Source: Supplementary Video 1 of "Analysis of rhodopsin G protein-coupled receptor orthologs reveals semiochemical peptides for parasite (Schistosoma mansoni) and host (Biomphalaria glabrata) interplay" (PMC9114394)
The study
The authors look for G protein-coupled receptors shared by the parasite's miracidia (free-swimming larvae that infect the snail) and the snail, then test candidate ligands on miracidial swimming.

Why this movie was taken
It is a representative assay for synthetic buccalin, a snail neuropeptide. About 30 miracidia, roughly 2 h after hatching, are in water in a Petri dish; 2 µl of peptide (100 µM stock for the matching figure) is added at the centre. Single view, inverted light microscope, no fluorescent marker. Camera rate 15 frames per second; stated field 2.500 × 1.875 mm. Assays were recorded for 1 min before and 1 min after addition; how the clip is cut or sped up, and where addition falls, is not stated. No clock or scale bar is visible in the frames checked. The dark central object is not identified.

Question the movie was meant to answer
Does miracidial swimming differ before and after buccalin is added, and if so, how?

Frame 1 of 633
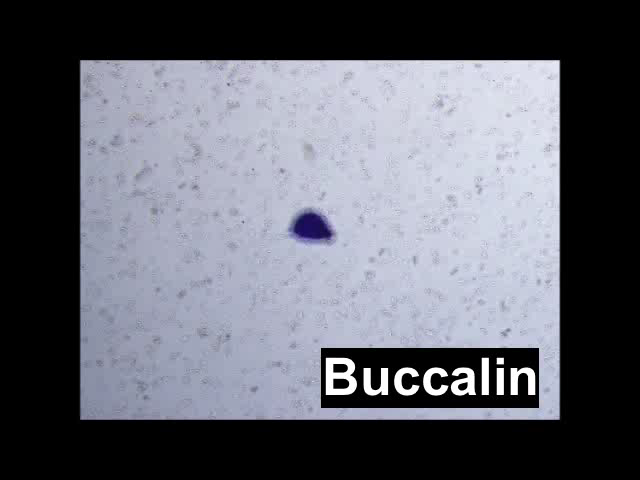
The system is a dish of roughly 30 *Schistosoma mansoni* miracidia about 2 h after hatching, larvae whose task is to find and penetrate a *Biomphalaria* snail. Each is known to be a ciliated swimmer, about 150 µm long, driven by beating epidermal plates and steered by body-wall muscle under a small nervous system. It does not feed, so it searches on stored glycogen for only hours. In other work, snail-derived chemicals make miracidia slow down, turn more and stay near the source [PMC6358113].

Buccalin, a snail neuropeptide, is being tested as such a cue. If a miracidial receptor, perhaps a GPCR, detects it, signalling could alter ciliary beat or muscle tone and so change speed, turning or time spent near the centre.

In this frame no miracidium can be identified. The faint body beside the dark central object is pale and diffuse, more like a clump of debris than a larva, and the scattered specks are far too small. The dark object is unidentified, possibly a mark or reference point, and should not be read as a larva. An almost empty field fits few larvae in a much larger body of water, but one still frame cannot show swimming, or whether buccalin is already present.

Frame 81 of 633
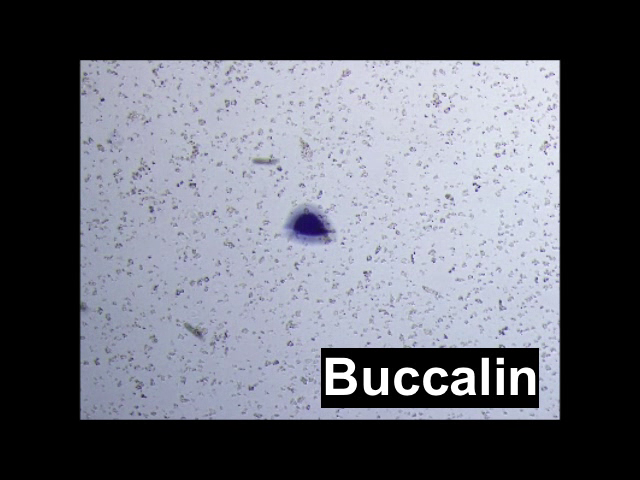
Miracidia are crossing this patch of water in fast, nearly straight runs and leaving it, as free-ranging searchers would. Slender bodies about 130 to 150 µm long appear while the specks stay put, and the field is often empty. Two are clear now, one near the dark object and one farther off, with the tip of a third entering at the left edge. The one near the object has come about 0.6 mm in a straight line over the last two frames.

At the stated 15 frames per second that would be over 4 mm/s, about twice the 2.2 to 2.4 mm/s reported for fresh miracidia [PMC3040701], so the clip is probably speeded up. Cilia beating in coordinated waves would drive such runs, and the narrow outline suggests an extended body wall, as in forward swimming.

The focal plane shifted gradually just before this frame while the specks kept their places, which is refocusing, not a cut. Seeing two larvae together is therefore not evidence of attraction, and whether buccalin is present remains unknown.

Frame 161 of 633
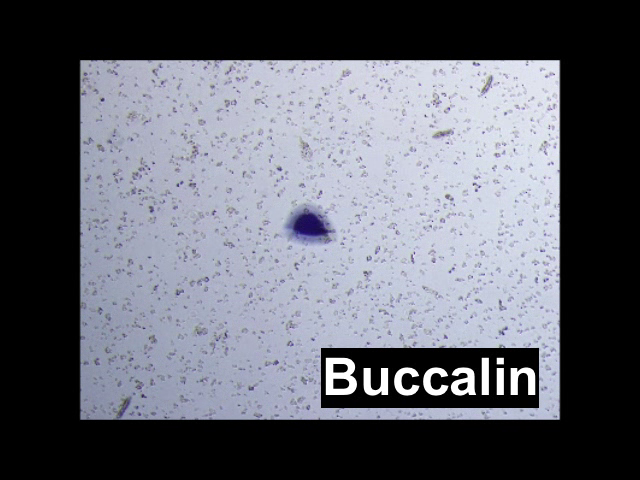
The miracidia are still passing through as independent searchers, with no sign of being held near the centre. Usually none to two larvae are in view, and the field is empty about a third of the time. Three are visible now, all well away from the dark object, which is within that fluctuation.

Individual larvae can be followed. One crosses from the left edge in three nearly straight steps of about 0.6 to 0.7 mm per two frames, and another travels the other way just as fast, changing heading by only a few degrees. Steady runs in different directions past fixed specks mean ciliary swimming, not drift in a shared current, and persistent headings carry a searching larva quickly into new water.

Some larvae look sharper than others, probably because they swim at different depths. One of the current three appears slightly bowed, which could be body-wall muscle on one side shortening to steer a turn, though a single posture cannot establish that.

Fast, brief, straight visits fit swimming without a strong response to buccalin, but whether peptide is present remains unknown.

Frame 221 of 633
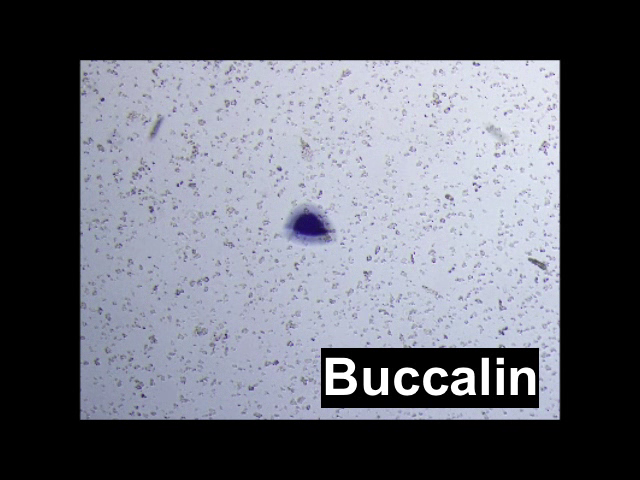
The miracidia are still coming and going as free searchers, and their paths remain fast and mostly straight. A larva that enters at the upper right crosses the field diagonally in equal steps of about 0.45 mm per two frames, passes close beside the dark object and carries straight on. The other larvae seen with it cover up to about 0.65 mm per step, so bodies lying close together at different angles are different animals crossing, not one animal pivoting on the spot.

Turns do occur: one arched larva probably swings its heading by about 60 to 80 degrees twice near the centre without slowing. One-sided shortening of body-wall muscle while the cilia keep beating would do this, so some turning belongs to ordinary search.

The field empties completely at times and at one moment holds five larvae, with three present now. Such swings fit chance encounters among few, fast animals better than recruitment. Another larva briefly lies against the dark object and then leaves, so nothing indicates retention or attachment. The larva at far right is sharp while the one above it is faint, consistent with swimming at different depths.

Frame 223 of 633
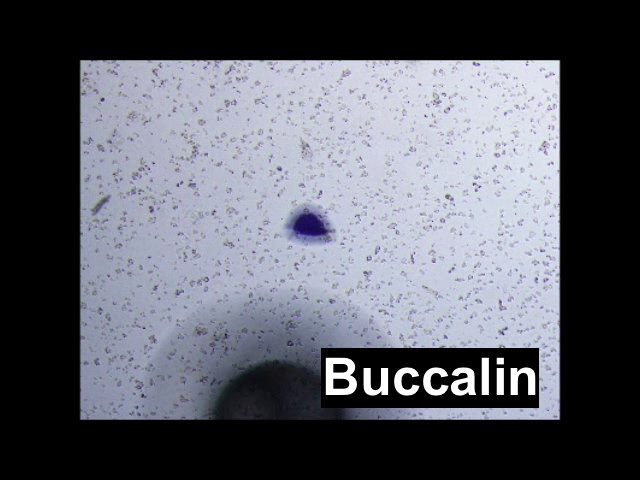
The assay is probably moving from baseline swimming to buccalin exposure. A large, rounded dark body with a broad soft shadow has entered from the lower edge within two frames, far too big for a miracidium and most likely the pipette tip bringing the peptide. If so, the swimming described so far was probably the pre-addition baseline, and the earlier focus shift was probably not the addition.

Release itself is not visible: the specks hold their places, so no strong flow has reached their layer. A small peptide would take many minutes to diffuse a millimetre, so early exposure should depend mainly on flow from the pipette.

Only one larva is clearly visible now, near the left edge. It could be the upper-left larva about 0.5 mm further along its axis; that implies nearly 4 mm/s in real time, fast enough to suggest accelerated playback or a different animal. Two others have gone from view, but such departures were already routine, so this is not yet a response.

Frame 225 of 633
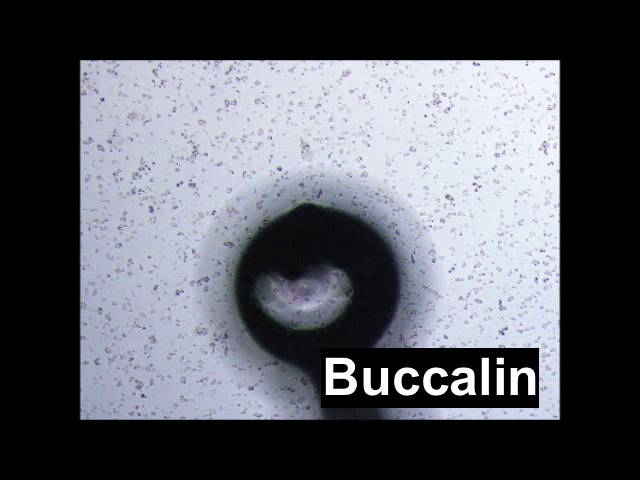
The miracidia are now probably at the point of buccalin delivery, though no response can be read yet. The dark ring with a bright, crescent-shaped interior, about 0.85 mm across and trailing a shaft toward the lower edge, strengthens the reading of a pipette tip, perhaps with a curved water surface around it. It reaches the centre within one frame and then holds still. Specks remain sharp through its bright interior, so the tip probably sits above their layer.

Those specks keep their places, so release is still not visible and any flow has not reached them. A 2 µl drop would be about 1.6 mm wide as a sphere, so delivery could expose much of this field quickly.

The larva near the left edge has gone and I can identify no other with confidence, but the tip hides roughly an eighth of the field and such gaps occurred before. Miracidia are known to respond to light and may also sense water movement, so shading or disturbance by the tip could briefly alter swimming without any buccalin receptor being involved.

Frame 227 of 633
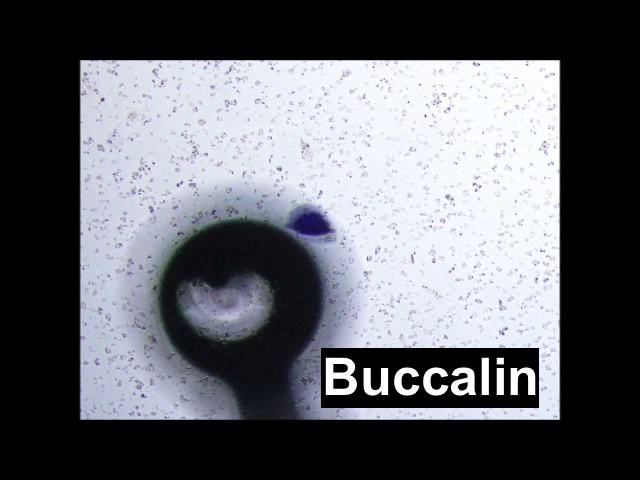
Buccalin delivery is probably still under way, and the miracidia show no readable response. The presumed pipette tip slides about 0.4 mm sideways within two frames, uncovering the dark central object exactly where it had been. Because the object stays put as the tip passes, it is probably an ink mark on the dish showing where to add peptide, rather than a larva or a drop just released.

The specks also hold their places despite this movement, so no strong flow has reached the dish floor, although water above them could be moving and carrying buccalin unseen. The tip's rim and bright interior keep much the same size, so nothing marks the moment of release.

I can identify no miracidium with confidence. Larvae may be hidden, displaced by stirring or simply elsewhere, as in earlier gaps. A peptide effect can be judged only from swimming after the tip withdraws.

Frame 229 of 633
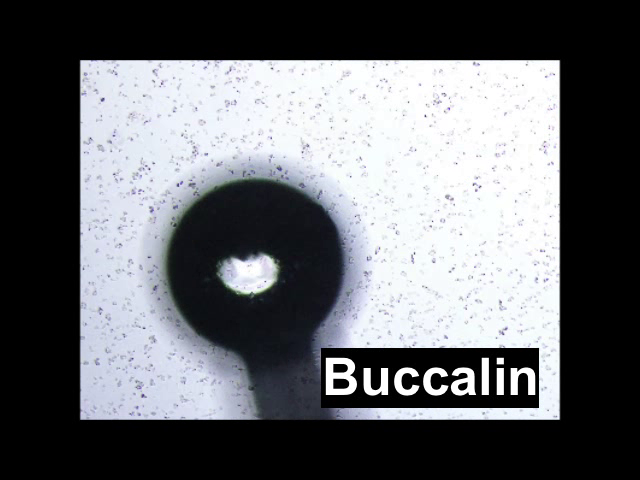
Buccalin may be entering the miracidia's water now, but the larvae still give no readable response. The fluid surface around the presumed pipette tip changes abruptly, which is the first possible sign of delivery. Within one frame the dark outline widens slightly, to about 0.9 mm, its bright interior narrows from about 0.5 to 0.3 mm, and then it holds. A more steeply curved surface would bend more light away, so liquid may be leaving the tip. Lifting the tip, and a meniscus with it, could look the same.

The outline is more than twice as wide as the shaft, so much of it is probably curved liquid around the tip. A sphere that wide holds only about 0.4 µl, so it is unlikely to be the whole 2 µl dose.

Settled specks stay put, so any peptide plume remains invisible. I can identify no larva; more of the field is now hidden.

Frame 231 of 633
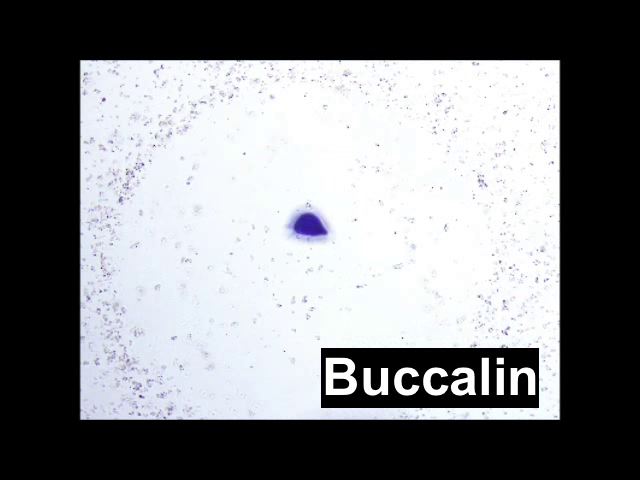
Buccalin solution has now very probably entered the miracidia's water, so the exposure period is starting. The presumed pipette tip is gone, and the debris has been swept from a rounded zone about 1.8 mm wide around the centre and crowded along its margin, most clearly at upper left. An outward flow along the dish floor, as when ejected liquid strikes the bottom and spreads, would do this and would carry peptide with it. Tip withdrawal may have added to the stirring. Some remaining specks are blurred, probably lifted off the floor. The central object kept its place, supporting an ink mark.

The specks were loose enough to move, so their earlier stillness shows that little flow had reached the floor before this.

The cleared zone shows where water pushed debris, not where peptide reaches. I can identify no miracidium; larvae may have been swept away too, so their absence is not yet avoidance. All this within two frames suggests a cut or accelerated playback.

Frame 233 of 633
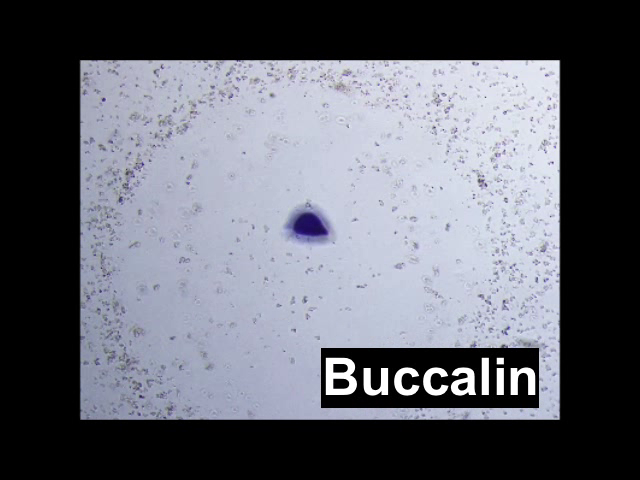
The miracidia's water is probably calming after buccalin delivery, but no change in their swimming can be read yet. The debris ring and the sharply focused specks hold their places, so the strong outward flow along the dish floor has already stopped. A few blurred specks inside the ring may shift by roughly 10 µm, as particles suspended in weak residual flow could. Such flow would keep mixing peptide through the water, unseen. Because the sweep finished so abruptly, a cut around delivery now seems more likely, and the time since addition is uncertain.

The camera's exposure has darkened, revealing faint specks, so the zone I called cleared is less empty than it looked.

Two smudges, one at the ring's upper margin and a longer one at lower right, are near larval size but stay put over this brief interval. They may be debris clumps; if larvae, they are barely moving, which needs later frames before it suggests slowing by buccalin.

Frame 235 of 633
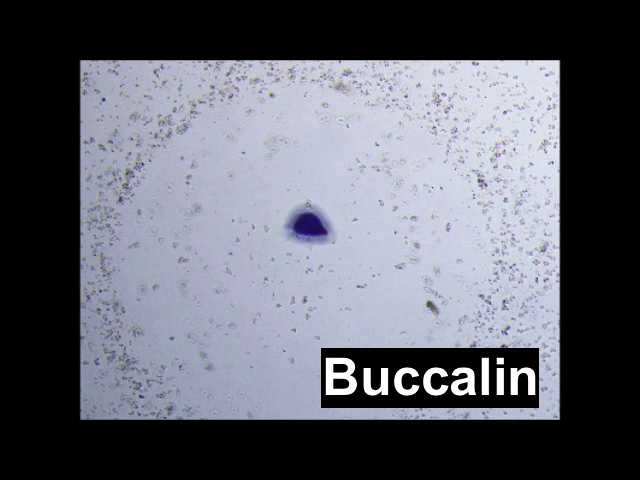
At least one miracidium is back in the water that probably now contains buccalin, the first larva I can identify with confidence since delivery. It lies just inside the debris ring, toward the lower right, and was not there two frames earlier. The settled specks stay fixed and the blurred ones barely shift, so its own cilia, not leftover flow, most likely brought it.

The longer smudge at lower right has gone, so it was probably an out-of-focus larva, while the one at the ring's upper margin stays put and is probably debris. If the vanished smudge is this animal, it covered about 0.5 mm, nearly 4 mm/s in real time and similar to the estimate before delivery, but two larvae are equally possible.

The body is about 95 µm long, shorter and stouter than the 130 µm seen earlier. Longitudinal muscle may have shortened it, or it may be tilted. One posture cannot show a buccalin response, which needs its path over coming frames.

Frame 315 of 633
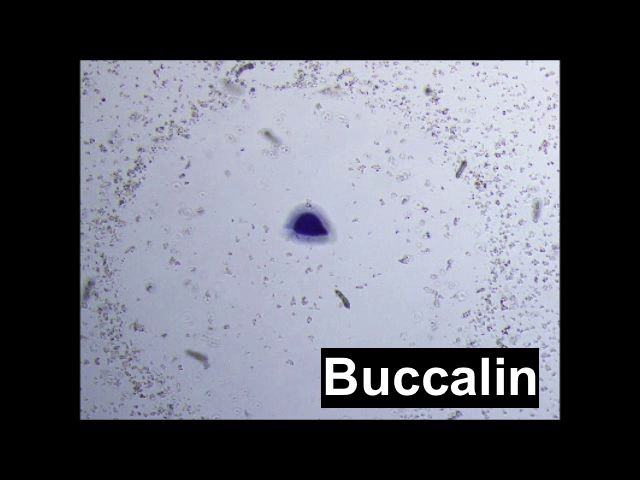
Miracidia are now swimming slowly and turning repeatedly in the water that probably contains buccalin, and they are accumulating there. The first larva back does not cross the field: it circles in one small area toward the lower right for several frames. A second, near the upper-left ring, doubles back again and again over about 22 frames and stays within a patch about half a millimetre across. Together they cover about 0.1 to 0.3 mm per two frames (median 0.2 mm), against 0.4 to 0.75 mm before delivery, and change heading by about 70 degrees per step instead of under 10. These two animals were the easiest to follow, so their values may exaggerate the change.

Shorter, more crooked paths would keep each animal here longer. Numbers rise from one, to three or four, to about nine, above the five seen at most before. The larvae are spread across the field, several along the debris ring and none at the central mark, so they are not homing on a point.

Several bodies are bowed, fitting one-sided shortening of body-wall muscle during turns, while gentler ciliary beating could account for the slowing. Peptide acting through a miracidial receptor could do both, but stirring could contribute, and without a water-only addition the peptide cannot be singled out here.

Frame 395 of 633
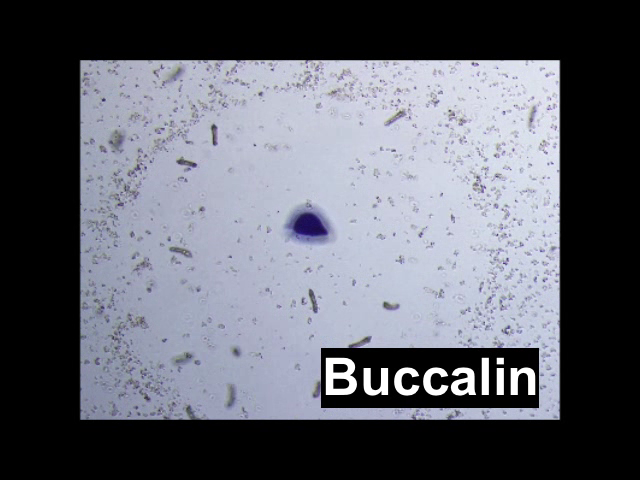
Miracidia keep accumulating in the water that probably contains buccalin. About seven to ten are present at most sampled moments, then roughly thirteen to fifteen at the last, near half the dish's approximate stock. Brightness and focus stay similar, so the darker exposure cannot explain this further rise. The larvae remain spread out and point in many directions, which fits locally altered swimming better than homing on the centre.

The crowd still moves in short steps. Late in this stretch, clearly more larvae lie within 0.4 mm of a larva seen two frames earlier than chance crowding would give, whereas the runs followed before delivery were all longer than that. The larvae are therefore not just more numerous; many go less far at a time.

Postures agree with more steering: almost all clear bodies were straight before delivery, while up to about a fifth now look hooked or bent, though overlapping pairs inflate that share, and about a tenth are shorter than 100 µm. Longitudinal muscle shortening on one side would bend them, but typical length is only slightly less than before.

Receptor-driven slowing and turning would retain larvae this way, although delayed effects of stirring, or light, remain possible. The debris ring largely persists, so renewed strong flow is unlikely to have gathered them.

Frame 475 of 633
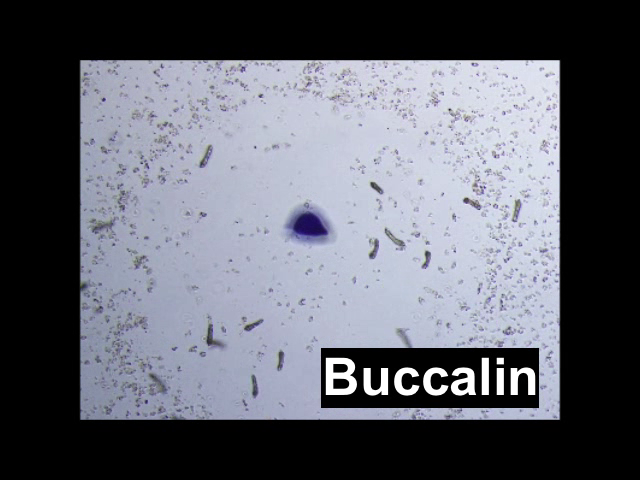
The miracidia now seem held at a sustained high density in the water that probably contains buccalin, no longer accumulating steadily. Roughly 11 to 15 probable larvae are present at most moments, with a dip to about nine and then a return to about fourteen. That rebound suggests continued exchange with the surrounding water: larvae stay longer or return more often, but are not trapped or paralysed. One touches the central mark briefly and leaves, so the mark is not a site of attachment.

Curved and straight bodies coexist, so muscle is still flexing them. One larva looks only about 60 µm long, strongly contracted or tilted end-on. Loose groups and overlapping pairs form and break up, as crowding alone could produce.

Debris is also shifting: the upper-left ring looks looser and a clump near the left side changes shape. Larvae swimming near the floor probably push these grains with their cilia or bodies, though weak flow could contribute. The persistent crowding is what the slower, more crooked swimming seen as the crowd formed should produce, although at this density individual paths can no longer be followed reliably.

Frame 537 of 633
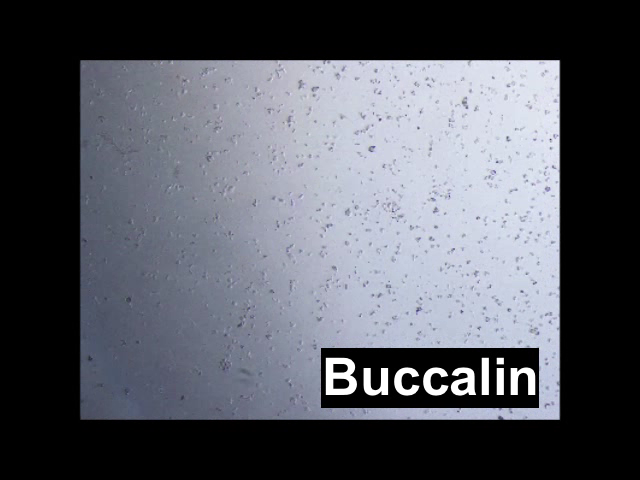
The miracidia appear concentrated around the buccalin delivery site, rather than equally crowded throughout the water. The dish is now being shifted under the objective, so the sudden emptiness of the present view is a change of place, not a departure. About ten to fourteen larvae occupy the central field before the move and again when the mark returns to view midway through. Between those visits the dish slides several millimetres one way, to a scalloped border with a smooth, speck-free area beyond it, most likely where the pool of water ends on dry plastic. The water inside that border holds none to three larvae at a time. As the swept zone leaves view on the other side, larvae thin out over the debris-rich floor.

This spatial contrast strengthens the case for local retention: larvae that turn more and slow down in peptide would stay longer near its source, probably through a receptor acting on cilia and muscle. It also makes a dish-wide rise in visibility less likely. No such survey was shown before addition, but the outer counts now resemble those at the centre before delivery. Central crowding caused by light or stirring remains possible.

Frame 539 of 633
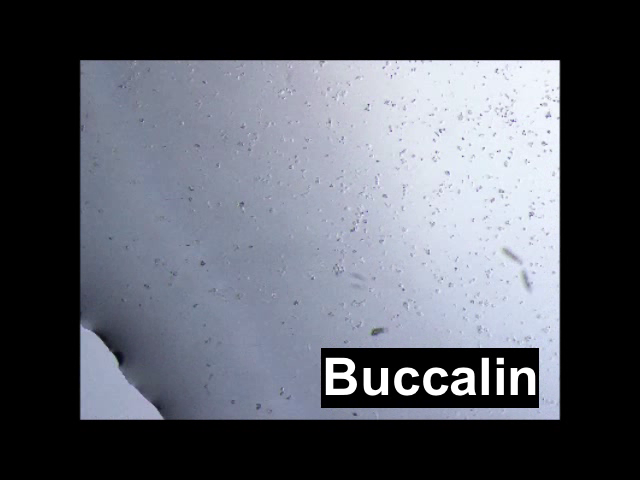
Miracidia are also present near what is probably the edge of their water, so any holding around the delivery site is partial. The dish has shifted about 0.8 mm, exposing a smooth, speck-free area beyond a ragged border with a dark meniscus, most likely dry plastic. A similar border appeared after travel in the opposite direction, and each lies roughly 6 to 7 mm from the ink mark, so the larvae probably swim in a shallow pool about 13 mm wide. A sister assay from related authors used 200 µl pools on a dish [PMC9652980]. Its boundary could return departing animals to the centre whatever they sense.

Spread evenly through such a pool, about 30 larvae would give only about one per view. That matches the centre before delivery and is far below the dozen there now.

Three larvae are visible, two extended to about 110 to 130 µm and one only about 80 µm, probably contracted or tilted. With the dish's movement subtracted, their positions were under the label or outside the previous view, so they need not have just arrived. Three here against about a dozen centrally still fits local crowding near buccalin, but this is one brief sample.

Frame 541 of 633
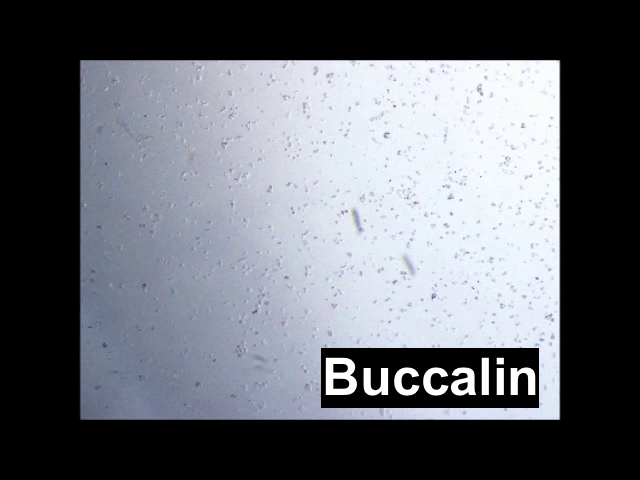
Miracidia remain sparse in this debris-rich water between the pool's probable edge and the delivery site, which again fits crowding near buccalin rather than throughout the pool. The dish has moved about 0.65 mm back from the edge, yet only two definite larvae are visible, and the label hides part of the field.

With the dish's movement subtracted, both larvae occupy floor positions that were empty two frames earlier, and the short larva near the debris has gone. If these are the two extended larvae seen before, each covered roughly 0.5 to 0.7 mm, the pace of larvae before delivery and two to three times that of the larvae followed near the centre afterwards. Slowing may therefore be local, although water lagging behind the moving dish could have carried them partway. Both are straight and about 110 to 120 µm long, the extended posture of forward swimming, unlike the bowed bodies near the centre. Two animals are too few to establish that difference.

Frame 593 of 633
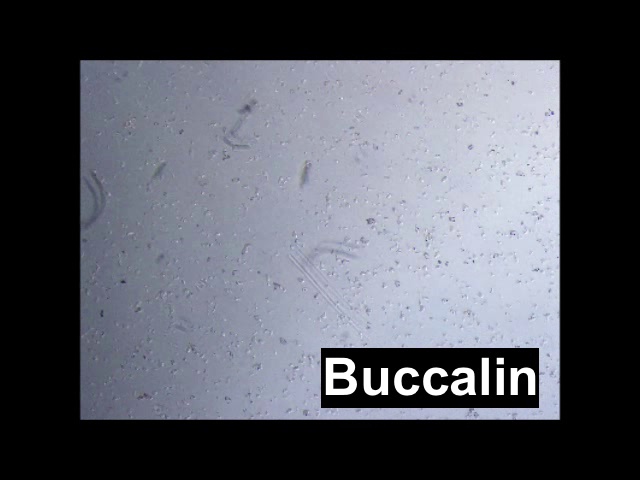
The miracidia remain concentrated around the buccalin delivery site, and the contrast now holds on repeated visits. As the dish is moved back and forth, the area around the ink mark holds roughly ten to twelve larvae each time, the outer debris-rich water none to three, including the single definite one visible now, and its margin an intermediate number. In one marginal view, nearly all larvae lie on the side facing the swept zone.

The crowd stays with its place in the dish, not with the illuminated field, which makes gathering in the microscope's light less likely, although these excursions are brief. Several central larvae are short and stout, about 75 µm, while the one here is extended. That would fit more muscle contraction and turning near peptide, but one outer animal cannot establish a difference.

Receptor-driven slowing and turning remain plausible; lingering effects of injection are not excluded. The straight and curved lines here are probably scratches or fibres, not larval trails, and a faint slender body among them keeps its place on the dish, so it is a mark or debris.

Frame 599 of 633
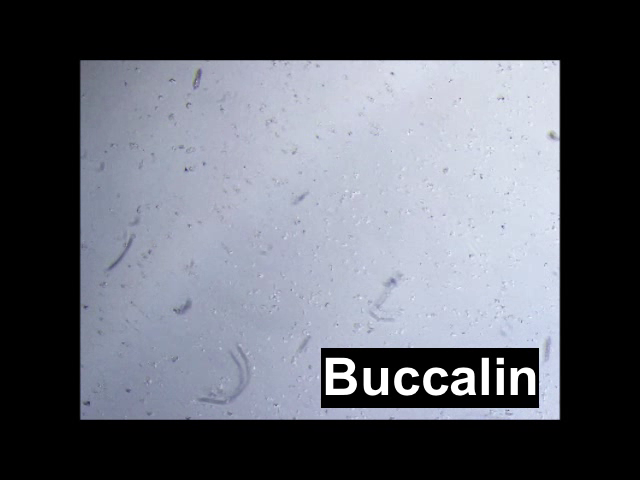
Miracidia away from the ink mark are still swimming in and out of sparsely occupied water, so dense crowding remains confined to parts of the dish seen earlier. The dish slides about 1.2 mm, and the scratches or fibres make it possible to separate swimmers from dish features. Three probable larvae lie near the edges of this view. With the dish's movement subtracted, the two farthest right occupy places that were empty three frames earlier, so their cilia probably carried them in. A sharp larva present midway through the move has also gone.

The slender bodies in mid-field travel with the dish, so they are debris or marks, and their stillness says nothing about paralysis by buccalin. The few real larvae here come and go within a few frames, as larvae did at the centre before delivery.

